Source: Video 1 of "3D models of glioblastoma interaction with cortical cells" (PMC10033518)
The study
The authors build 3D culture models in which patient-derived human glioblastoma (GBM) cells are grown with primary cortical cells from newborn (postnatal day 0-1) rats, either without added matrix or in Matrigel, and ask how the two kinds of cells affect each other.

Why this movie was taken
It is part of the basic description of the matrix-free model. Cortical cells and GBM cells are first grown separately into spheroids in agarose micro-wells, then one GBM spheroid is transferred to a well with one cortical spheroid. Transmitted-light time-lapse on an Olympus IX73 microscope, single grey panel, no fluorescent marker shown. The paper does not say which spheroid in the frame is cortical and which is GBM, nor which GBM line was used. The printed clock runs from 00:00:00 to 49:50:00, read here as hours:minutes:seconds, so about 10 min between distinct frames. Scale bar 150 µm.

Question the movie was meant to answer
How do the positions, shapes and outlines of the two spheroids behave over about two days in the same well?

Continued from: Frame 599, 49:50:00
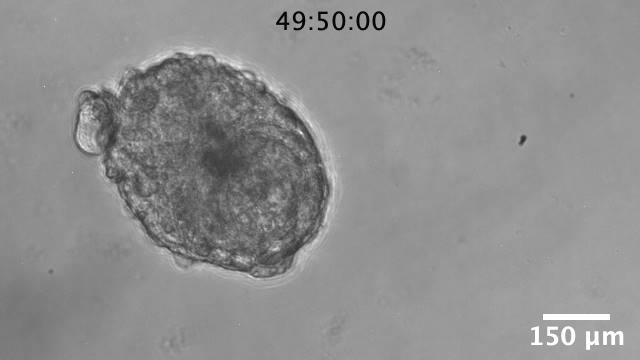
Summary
With little grip on the non-adhesive agarose, the cells hold mainly to each other, and the two spheroids behave much like viscous drops. At 00:00 they lie apart. They drift further apart, to about 190 µm at 02:00, then approach and touch at 04:20, mostly through the oval one moving. Rolling down the well floor could explain the approach; attraction or traction is not shown.

After contact, new junctions probably zip the surfaces together: the neck grows from about 100 to 190 µm in 20 minutes, then slows, as cortical actomyosin tension works against viscous tissue. It reaches 330 µm by 16:50. The waist is gone by about 20:00, partly because the smaller lobe tapers. The length-to-width ratio then falls from about 1.5 to 1.3 by 45:40 and stays there, ending as a blunt egg at 49:50. Throughout, the body rocks and rolls as one bonded tissue, much faster than its packed cells rearrange.

Inside, a dense patch, derived at least partly from the oval spheroid's dark mass, and the smaller lobe's curved border persist, so coalescence has not visibly become mixing. Loosely attached clumps and blebs remain at the surface.

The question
The movie answers clearly for position and outline, and partly for shape and internal organisation. Two separate spheroids (00:00) meet, adhere and stay together: a two-lobed body with side notches (17:00) becomes a tapered one (28:50, 31:40) and finally a blunt egg (49:50). They never separate or disperse. The outline loses its waist but stays studded with knobs and blebs.

Rolling limits measurement of late rounding. The movie cannot show which lobe is tumour, whether single cells invade, or whether fusion is specific to this pairing: there is no label, depth view or same-type control, and it shows only one pair. Labelled glioblastoma cells do infiltrate fused cerebral organoids in other work, followed over days to weeks (PMC11887666), so invasion here could be missed.

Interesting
First, the smaller lobe keeps an inner border, often lost but repeatedly recovered up to 49:50, beneath a layered rim. Differing cohesion could keep the tissues sorted, or one could be partly enveloping the other. But the oval spheroid already had a smooth skin and concentric contours before contact, so the layering may be its own; neurons do sort around a glial core in brain-like spheroids (PMC10520685). I am moderately confident of the border, not of its cause. Species-specific labelling, light-sheet imaging and cadherin perturbation would test this.

Second, the waist fills within about 16 hours of contact, but the long axis rounds far more slowly and seems to stall. Viscous interior tissue, matrix or jamming could slow coalescence; spheroid fusion elsewhere also departs from the liquid-drop model, perhaps through matrix remodelling (PMC7387529). Confidence is moderate, because rolling alters apparent length. Same-type pairs, side-view imaging and myosin inhibition would help.

Third, loose surface bodies are never absorbed. The broad-end clump looks paler and thin-edged by 45:40 and lies elongated along the flank at 49:50, while a ball at the narrow end stands clear of the rim from 41:30 to 44:20. They could be extruded dying cells, fluid-filled swellings or poorly adhesive tissue. The clump's persistence is fairly certain, though changes in its appearance may reflect rolling. Live viability and caspase dyes, with cell-type labels, would distinguish these.

